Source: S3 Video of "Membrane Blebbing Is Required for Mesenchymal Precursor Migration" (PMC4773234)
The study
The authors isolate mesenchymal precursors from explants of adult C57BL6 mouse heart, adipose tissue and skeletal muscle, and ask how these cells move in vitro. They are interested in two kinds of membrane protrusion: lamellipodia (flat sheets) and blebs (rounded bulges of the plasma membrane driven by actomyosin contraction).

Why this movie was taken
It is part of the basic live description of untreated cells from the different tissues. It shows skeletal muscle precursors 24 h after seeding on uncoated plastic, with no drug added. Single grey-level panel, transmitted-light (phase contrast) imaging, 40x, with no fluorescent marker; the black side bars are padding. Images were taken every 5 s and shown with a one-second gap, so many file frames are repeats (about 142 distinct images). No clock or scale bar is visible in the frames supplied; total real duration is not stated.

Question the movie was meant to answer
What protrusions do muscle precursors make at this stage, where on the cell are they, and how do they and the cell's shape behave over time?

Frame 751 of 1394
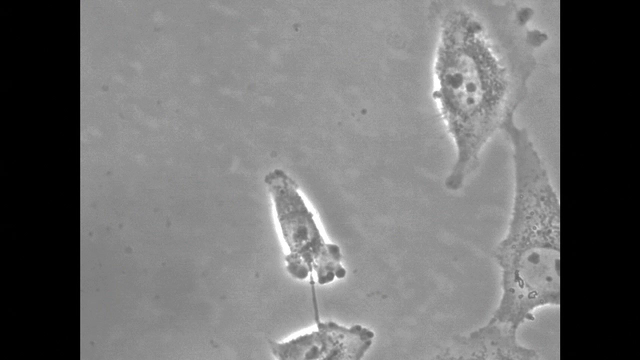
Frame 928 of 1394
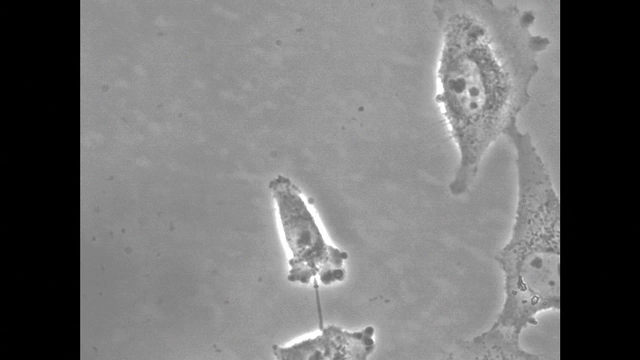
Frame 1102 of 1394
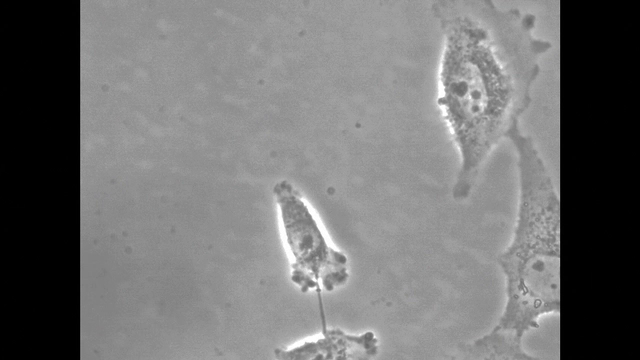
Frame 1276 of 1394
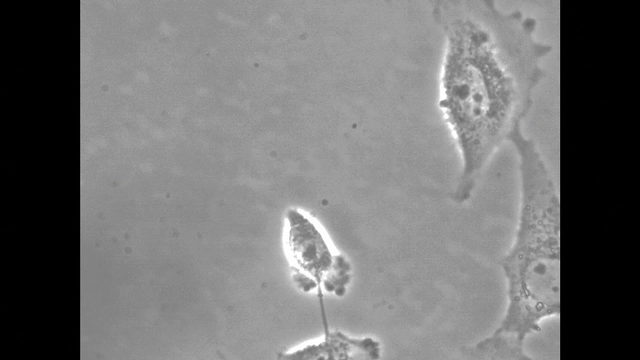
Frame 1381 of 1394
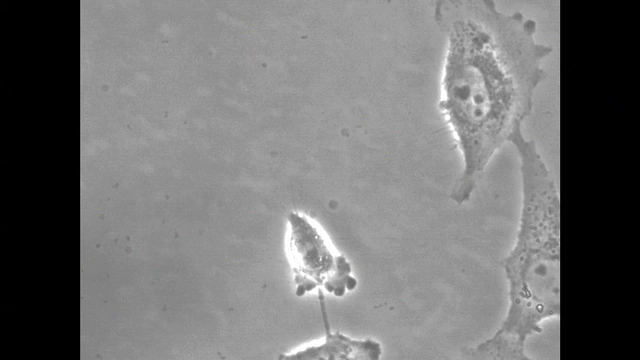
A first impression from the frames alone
The narrow pole stops blebbing and compacts into a smooth tip before it snaps inward. Seen: the pole carries discrete knobs at 1102-1144. They merge into a compact cap by about 1183 and a smooth nub by 1223, and the tip then recoils within one sampling step before 1262. Established: tail release can follow adhesion failure, and bleb retraction requires actomyosin to re-form under the membrane. Inference: the loss of knobs may be a visible precursor. The cortex may first seal and contract locally, and the adhesion then fails under the added load. The background predicts blebs from contraction but not this order: blebs, smooth contractile tip, release.

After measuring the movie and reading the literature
Cell tip narrows and slips before letting go
In the one release event filmed, one end of a muscle precursor cell narrowed and its small knobs crowded together while that end was already sliding inward faster and faster, so the smooth tip looks like part of the pulling-in and not a separate warning step; the cause was not tested.

What is missing comes first. This is one release in one cell. Adhesions, myosin and actin were not imaged, no other movie resolves a release, and no non-releasing pole was scored. The order of events can be measured; its cause cannot.

The small central cell is held at a narrow upper pole and at a broad blebbing front tethered to the cell below. The first reader saw the pole lose its knobs, become a smooth nub and snap inward, and proposed that the cortex seals and contracts before adhesion fails.

The crowding is real. Over images 40-48 the dark cap narrows from about 20.8 to 13 px and three lobes become two, with about 90% of the dark area kept. A neighbour stays equally sharp at the end, so global defocus is not the cause, although defocus did produce an earlier smooth spell at f571-721.

The proposed order is not. With the file reduced to its 56 distinct images and stage drift removed, the pole is still for about 100 s, then creeps at about 0.25 px per image. Much of that creep is shared by the cell body. From image 42 the tip takes steps of 0.5, 1.0, 1.0, 2.25, 3.75 and 5.25 px, then about 10 px at f1228, earlier than the reported snap; the body moves only about 1.2 px over images 43-48. The 'smooth nub' of f1219 had already travelled about 19 px. It is a pole in the middle of release, not a resting stage before it.

Whether blebbing stops is undecided. The tip pattern changes little between images, but the measure was high there all along and the front was equally quiet in this window. Two lobes remain at f1219, so the smoothness is partly a limit of resolution.

The best reading is ordinary: a weakly attached pole slips under tension, narrows and lets go in a runaway (about 70%, inferred). A local contraction first remains possible (about 18%), because narrowing leads the acceleration by 15-20 s. That lead is the only part worth following.

The source paper already says that this cell 'migrated and retracted' while blebs persisted at the leading edge; Fig 1, S1 Fig and S5 Fig, which I opened, do not show the pole release. Abrupt retraction of a narrow fibroblast rear is known (PMC10881163, abstract only), and slip with mutual reinforcement of adhesion loss and contraction is described in PMC10165398. What is new is timing from a single event, so the score is low.

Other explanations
1. First reader's reading: blebs stop, cortex seals and contracts locally, adhesion then fails (about 18%). For: narrowing starts 15-20 s before the acceleration. Against: no resting smooth stage exists; the compact cap appears while the tip is already accelerating; stopping of blebs is not shown. Not excluded, because cortex and adhesion were not imaged.
2. Optical cause of the final smoothing, through local lifting or limited resolution (about 7%). For: an earlier smooth-looking tip at f571-721 sharpens at f745 together with neighbour focus (6.25 to 7.22) and debris (6.22 to 7.65), so defocus can mimic smoothing. Against: field focus is steady in images 45-48. Local lifting is not excluded.
3. Apoptosis or photodamage rounding (about 5%). For: the cell shortens and brightens at the end. Against: front blebs persist and neighbours look normal; no death marker.
4. Extra pull through the tether to the lower cell: possible contributor, untested.

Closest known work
Nearest opened: PMC10165398 (passages), Dynamics of cell rounding during detachment. Partial adhesion loss triggers actomyosin remodelling and ERM activation, which promotes further adhesion loss; adhesions slip in interphase HeLa cells treated with Accutase. Same: slip, and adhesion loss and contraction reinforcing each other. Differs: enzyme, whole-cell rounding over minutes, conditions chosen to avoid blebbing. Left as new: only the 5 s timing of narrowing, knob crowding and acceleration at one blebbing pole (n = 1).
Source PMC4773234 (opened): says this cell retracts.
PMC10881163 (abstract only): fibroblasts make irregular, abrupt retractions of a narrow trailing edge; same kind of event.
PMC4632591 (abstract only): model of single bleb retraction by cortex re-forming and membrane shrinkage; not pole release.

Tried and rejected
Phase correlation on empty background and the lower-right region failed (pinned to the sensor pattern or black bar); replaced by template tracking of dust and debris. Threshold segmentation of the tip jumped between objects; replaced by an axial profile checked by eye, which fails after image 48, so later tip positions are not used. Automatic blob counts varied from 3 to 10 with focus and were not used. Pattern correlation at the tip was tried as a test of blebbing and is too insensitive to decide it. Six literature searches and a seventh gave no closer match; that does not show absence in print.

